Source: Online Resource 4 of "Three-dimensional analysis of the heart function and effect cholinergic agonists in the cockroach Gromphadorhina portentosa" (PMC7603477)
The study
The authors open male Madagascar hissing cockroaches from the ventral side, remove the viscera and leave the tube-shaped heart (dorsal vessel) beating in saline. They film it through a stereomicroscope, record its dorsal-ventral movement with an isotonic transducer, and test acetylcholine, nicotine and muscarine.

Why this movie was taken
It is one of two recordings of an intracardiac valve in the third abdominal segment with nicotine, a cholinergic agonist applied as a 20 µl drop on the heart. The text cites both recordings when discussing 5.3 µM; the caption gives no dose and does not say when nicotine was added or whether a control period is included. Single panel, ordinary light, no fluorescent marker; brownish tint, black bars at the sides. Valves may drift out of focus. The visible structures are not labelled, and orientation, frame interval and scale are not stated.

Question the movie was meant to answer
How do the intracardiac valve and the surrounding heart wall move in the presence of nicotine, and does this movement change over the recording?

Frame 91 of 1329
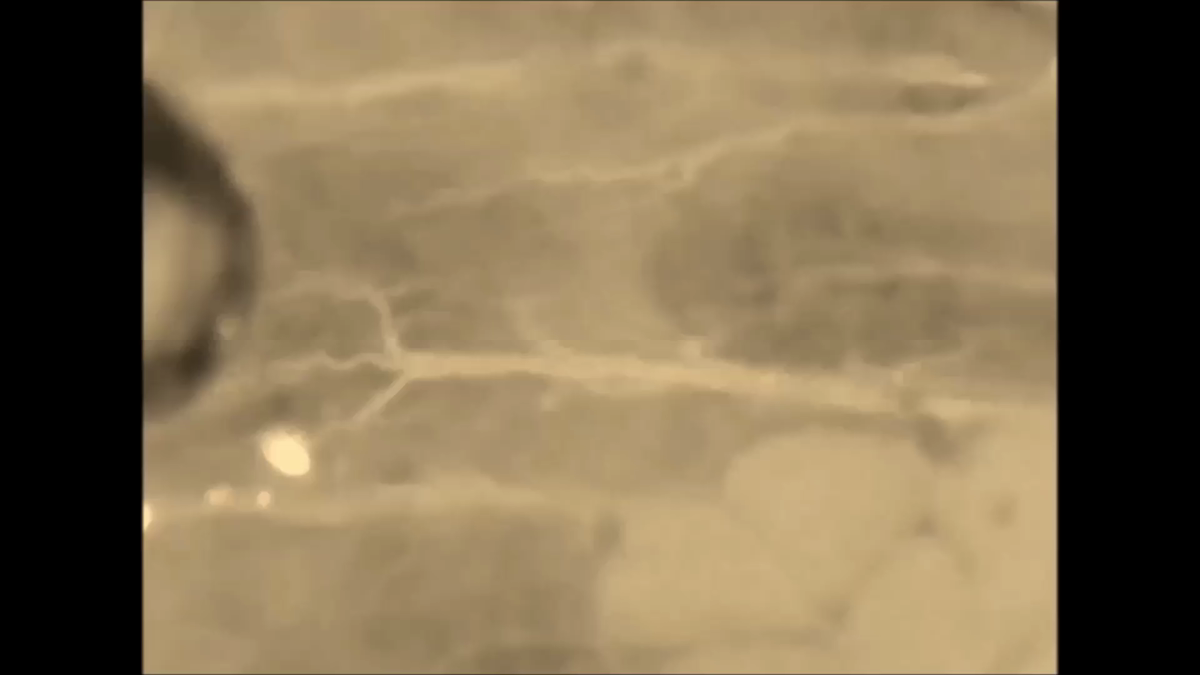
The heart is a contractile muscular tube beneath the insect's back, here exposed from the belly side and, by the "Control" title that opens the recording, not yet given nicotine. In insects generally, blood enters through slit-like ostia as the tube relaxes, and systole drives it mainly toward the head. Intracardiac valves limit backflow between chambers, while alary muscles and elastic strands suspend the tube and probably help it re-expand. The pale branching tubes across the field are probably air-filled tracheae supplying oxygen directly to the heart and its surroundings, and the rounded pale lobes beside them look like fat body.

Cockroach heart muscle can beat on its own, but cardiac nerves modulate it. Nicotine opens nicotinic acetylcholine receptors, which in insects sit mostly on neurons, so it would probably act by exciting neurons that influence the heart, though a direct muscle effect can't be excluded. The test is whether wall and valve change their rhythm, excursion or coordination from this control.

The wall looks translucent and intact, with continuous tracheae. The darker, rounded area between the two main tracheal branches may be the valve region, though its leaflets are not resolved. The dark-rimmed ring is not an ostium: similar rings lie at the heart in the study's other recordings, including the one synchronised with the transducer, so it is probably the transducer's contact or a drop around it. One still cannot reveal systole or diastole, or beating or arrest.

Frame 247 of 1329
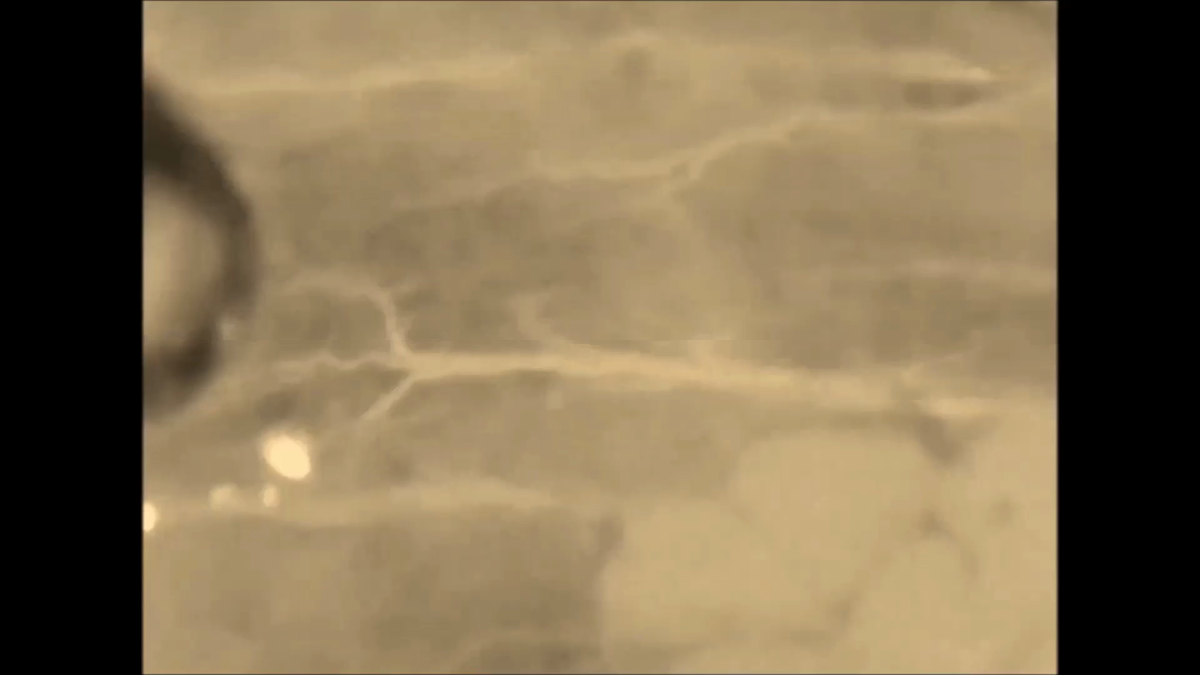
The untreated heart is beating: wall and attached tracheae swing out and back about every 56 frames, with two cycles complete and a third now returning, so the muscle is neither arrested nor held in sustained contraction. The main part of the outward swing takes about 8 frames and of the return about 11. A quick stroke with a slower return would suit contraction followed by relaxation, making the swing systole. Spacing points the other way, because the two main tracheae lie about 13% farther apart near the fork during the swing, as if the tube were filling. Beside the valve region they hardly separate, so the tracheae may ride partly on tissue next to the heart, and systole can't yet be assigned.

The rounded dark area, the likely valve region, changes in step with the wall. Its curved edge is distinct when the tracheae lie close near the fork and fades when they swing apart. Leaflets or tissue folds may be changing position, but dorsal-ventral movement through focus could give the same effect. Now the edge is still faint although the tracheae are mostly back, an intermediate phase.

Wall and valve region appear coupled. The weaker contrast now need not mean weaker beating.

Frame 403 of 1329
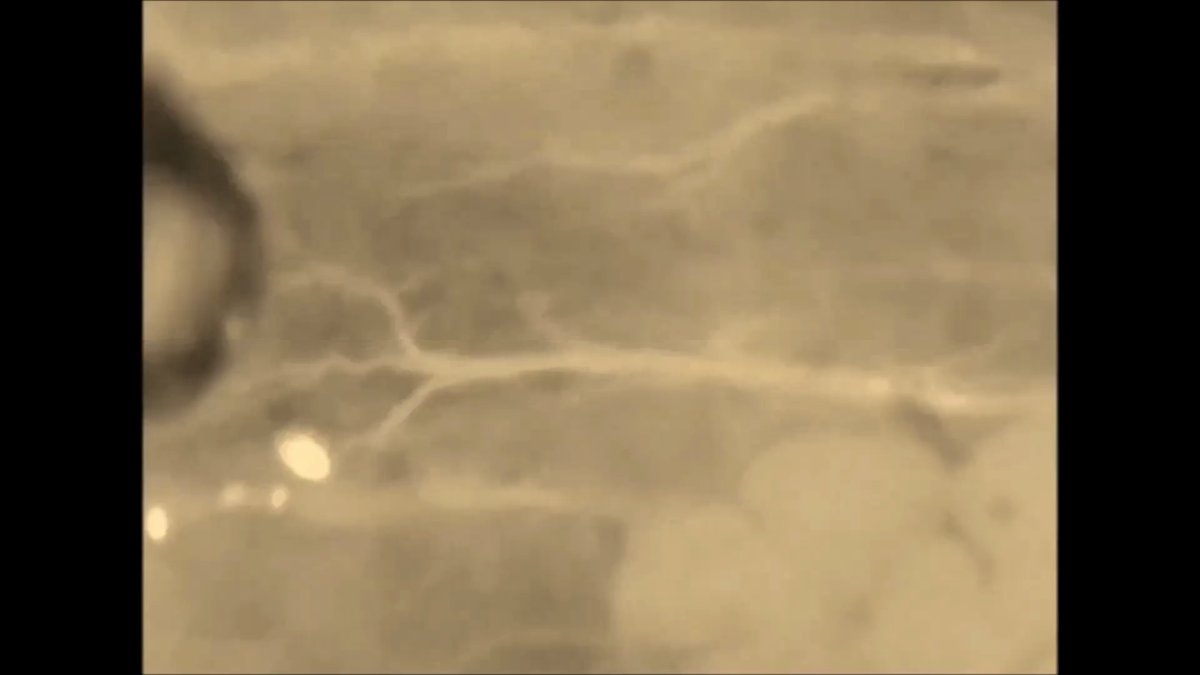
The untreated heart goes on beating, and its likely valve region forms a dark, curved pocket three times in this interval, about 55 frames apart, fading between. The pocket has folds and a pale strand along its middle. The folds could be valve leaflets or infolded wall, but their free edges are not resolved, so I can't say when the valve closes. Wall movement through focus also remains possible.

The pocket is faint now, and the tissue is near the end of its outward swing. The tracheae are farther apart near the fork but not beside the valve region, so this could be filling, or a contraction that drags neighbouring tissue. The tracheal fork and fat body have shifted together along the heart's length, so the beat probably tugs on its suspension, which makes tracheal spacing a rough guide to heart width.

The pocket does not simply mirror the wall's position. On each return it stays faint until the tracheae are well on their way back, and only then darkens. A change produced by focus alone should follow the wall more closely, so some separate movement of the valve folds is possible. The pocket returns as clearly each time, as expected of a steady control.

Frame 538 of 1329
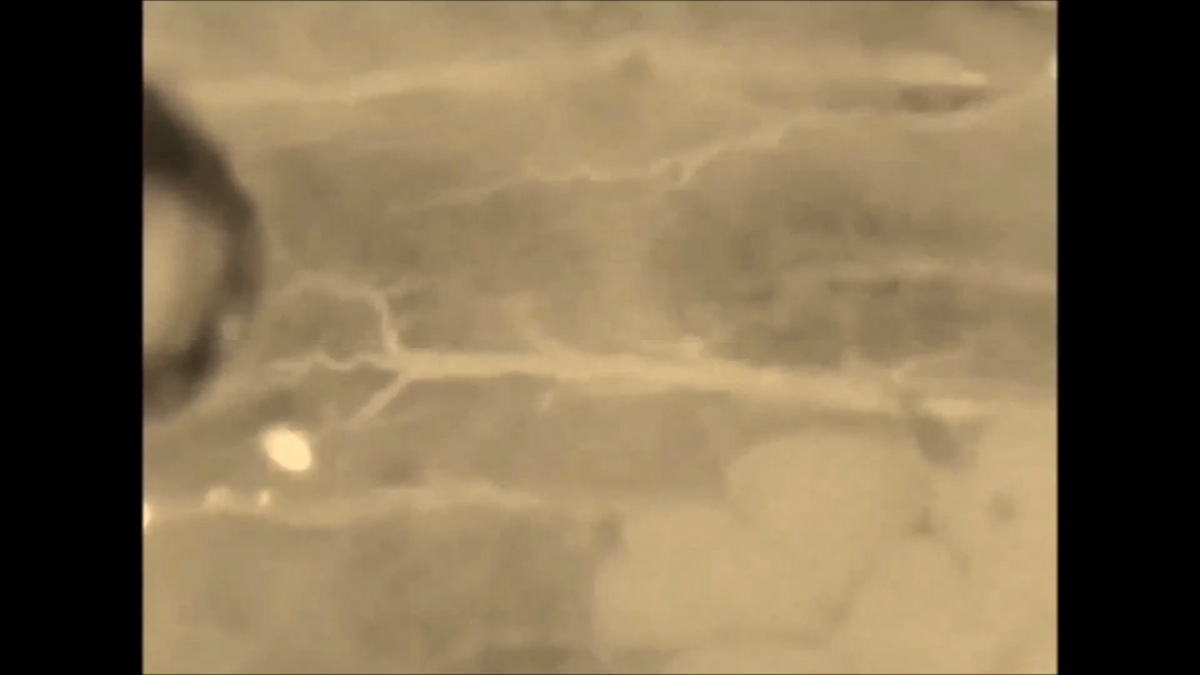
The untreated heart keeps a regular beat, eight outward swings since the control began at a mean of 55.5 frames each, and it is now at the phase with the pocket distinct. The dark pocket of the likely valve region forms clearly three times, now included, and fades between. Each time, the tracheae draw slightly together near the fork while the fork and fat body shift along the heart's axis, then swing back. Wall, valve region and attached tissue therefore move as one unit. Close tracheae would suggest systole, but the quicker stroke is the one that ends with the tracheae apart, so the two cues still disagree.

Fine tracheal branches now look kinked where they were smoother during the swing. They probably slacken as the tissue shortens, which would let them supply oxygen without restraining the beat, though sharper focus may exaggerate this.

A pale band crosses the tube beside the pocket's curved edge whenever the pocket is distinct. It could be valve tissue or a thickened wall fold, but no leaflet edge shows whether the valve is open or closed. The excursion shows no decline, so this is a stable reference for the drug.

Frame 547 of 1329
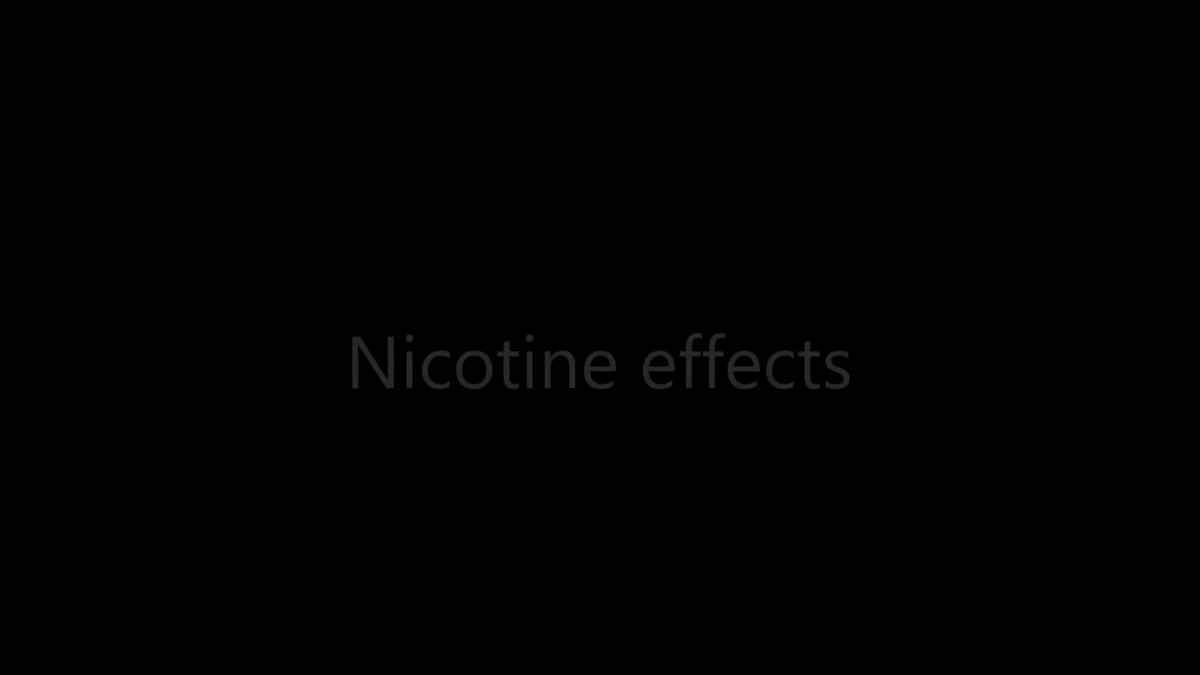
The heart is out of view here: the recording is interrupted by a title reading "Nicotine effects", so the darkness is an edit and not cardiac arrest. The recording opened with a "Control" title, so all the beating seen so far was the untreated reference.

In that control, the wall swung out and back every 55 frames or so, the pocket formed and faded with it, and the tracheae returned near their starting positions after every beat. If nicotine excites cardiac neurons, the next section could show faster beating, smaller excursions, incomplete relaxation or arrest, or a valve region that no longer follows the wall. The time between drug application and the next view is unknown, so an early, brief response could be missed.

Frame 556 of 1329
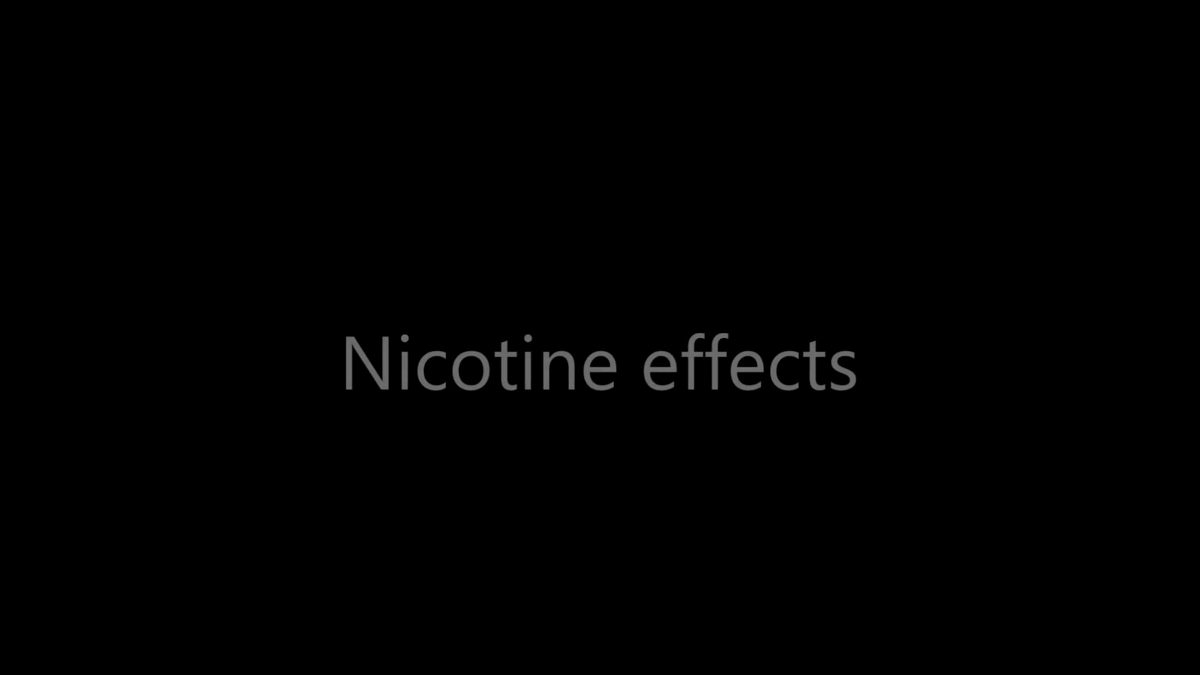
The heart is still hidden behind the "Nicotine effects" title, so this interval says nothing about whether wall and valve are beating, slowing or stopped. The preparation may have gone on beating through the cut, but the edit probably conceals both the application of the drop and the delay before filming resumes.

That delay matters for what comes next. Nicotine has to diffuse from the drop through the saline to its receptors, probably on cardiac neurons. In other preparations, nicotinic receptors often desensitize when agonist persists, so early excitation can give way to a weaker response or even block. The first view after the title could therefore catch the heart in either state. The useful comparison will be with the titled control: whether the wall still returns fully between strokes and the valve-region pocket still forms and fades with it.

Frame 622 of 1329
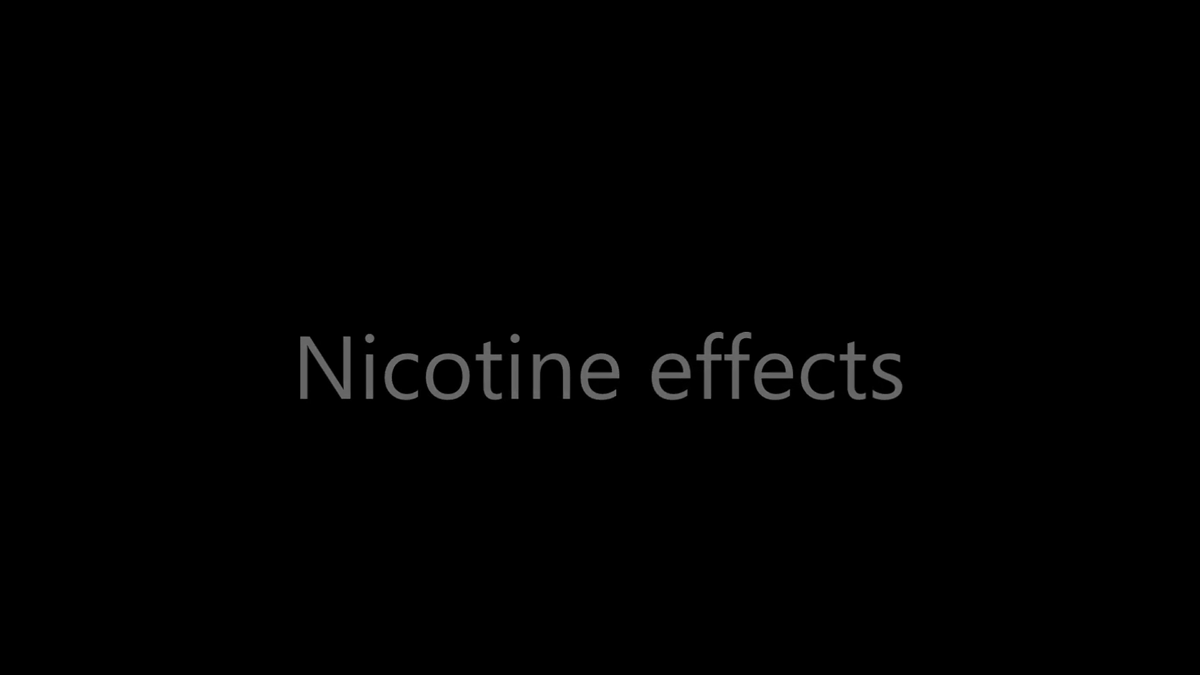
The heart remains out of sight behind the title, now fading, so nothing can be said about its beating or its response to nicotine over this interval. The length of the title is not a measure of how long the drug has acted.

When the heart returns, its resting position will matter as much as its movement. A wall that stays narrowed between beats would suggest sustained contraction, whereas one held wide would suggest arrest in diastole or a stronger pull from the alary muscles. A normal excursion at a changed pace would fit an effect on the rhythm, probably through cardiac neurons. None of these would identify the receptor-bearing cell, and the drop itself could shift the tissue or focus, so a change in the valve region will be convincing only if it persists through several beats.

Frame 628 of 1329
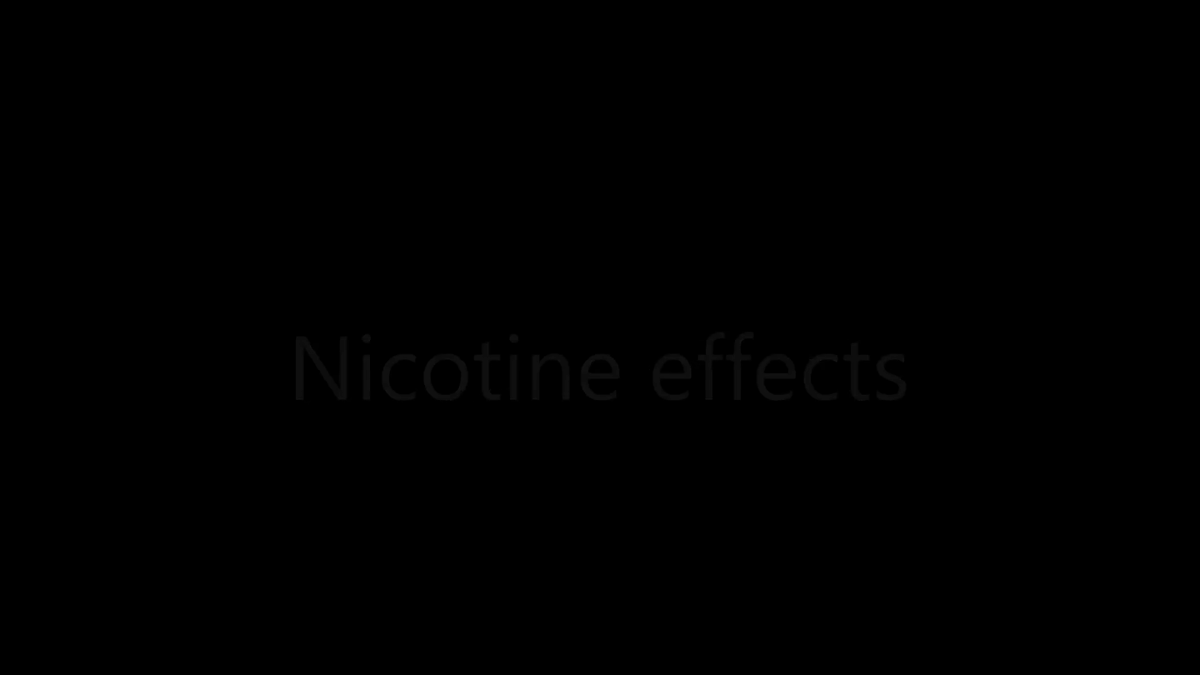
The heart is still hidden, with only the last trace of the "Nicotine effects" title left, so this interval shows neither beating nor arrest and adds nothing about the drug response.

When the heart returns, one view will not be enough. A beating heart passes through narrow and wide states in every cycle, so a single narrowed wall or faint valve-region pocket could be an ordinary phase of the beat. Nicotine would be a credible cause only if successive views show the wall failing to return to its earlier relaxed position, or the pocket no longer forming and fading with it. Even then, no saline-drop control has appeared so far, so mechanical disturbance from adding fluid, or gradual decline of the dissected heart, would remain possible alternatives to receptor activation.

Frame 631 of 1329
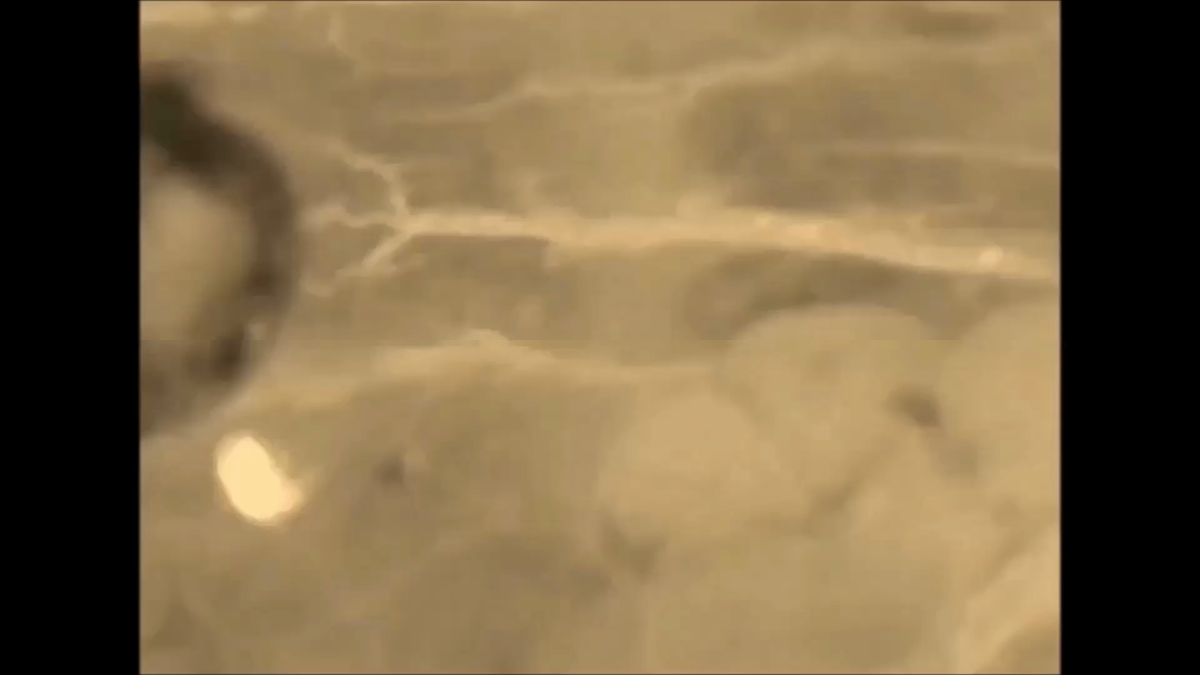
The heart is back in view after the title, now presumably exposed to nicotine, and its wall and tracheal supply look intact. The tracheal trunk is continuous to its fine terminal branches and the fat-body lobes still lie alongside, so there is no obvious tearing or collapse.

The tissue does not lie as it did in the control, however. The trachea on the side away from the fat body is roughly 25-30% closer to the trunk than in the matching control phase, while the strand on the fat-body side is as far away as before. Sustained narrowing on one side could do this, but so could a roll of the preparation about its long axis, perhaps when the drop was added. The one-sidedness makes a roll at least as likely as constriction.

The valve region shows soft shadows on both sides of the trunk, at about the same level along the heart, with a paler band crossing beside them. These could be paired valve folds, although shading from the neighbouring fat body could explain the one on that side, and no leaflet edge is resolved. The pocket is still moderately distinct, as in an ordinary beat close to its pocket-distinct phase, so only movement can show whether it still forms and fades.

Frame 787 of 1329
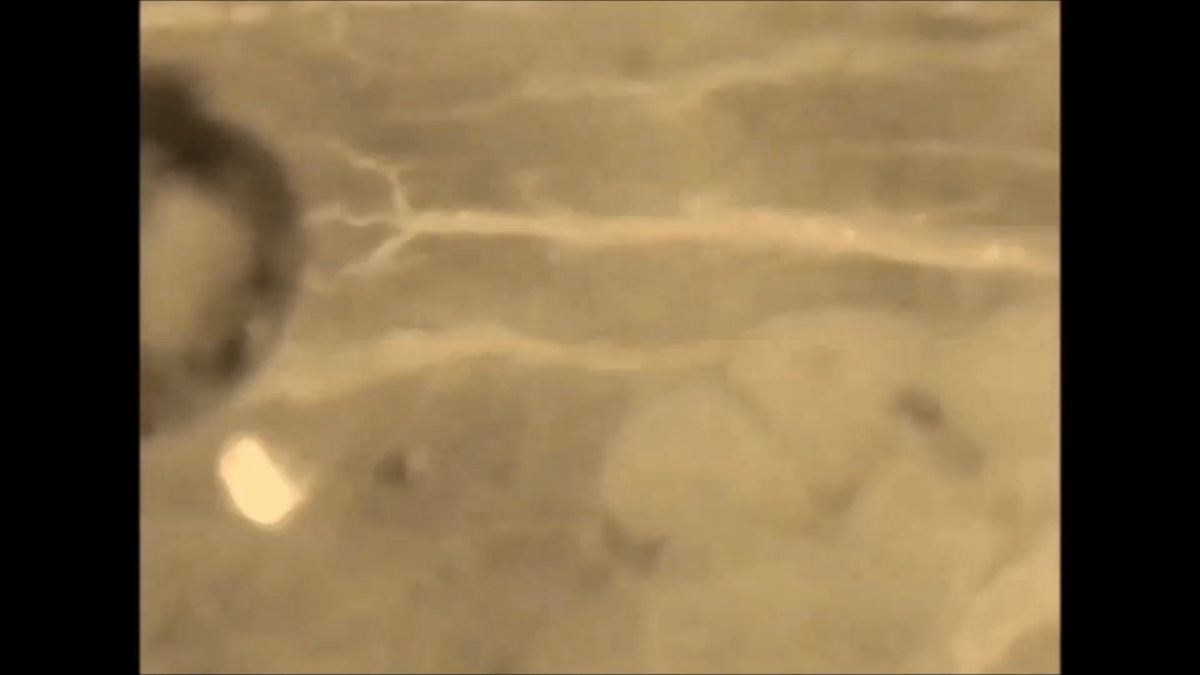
The heart is beating under presumed nicotine at its control pace, with three contractions about 55 frames apart, so it has neither arrested nor visibly slowed. The valve-region shadows fade and return with each beat and are faint again now, with the wall already partly re-expanded. The shadows on the two sides of the tracheal trunk are strongest together. This favours paired valve folds or opposite sides of one lumen over simple fat-body shading, though shared movement through focus could also link them.

The pattern of wall movement has changed even though the rhythm has not. The pale strand along the fat body now moves about 17% closer to the trunk each time the shadows fade, whereas in the control the strand in the same place barely moved. The trachea on the other side, which swung outward in the control, now hardly moves. If the strand marks the heart's edge, the wall narrows as the pocket fades; the quicker stroke also leads into the faint phase, so this is probably systole. The opposite spacing change in the control keeps that uncertain.

Nicotine might redistribute contraction or the pull of the suspension. A roll of the preparation between the sections would also change how the same movement looks.

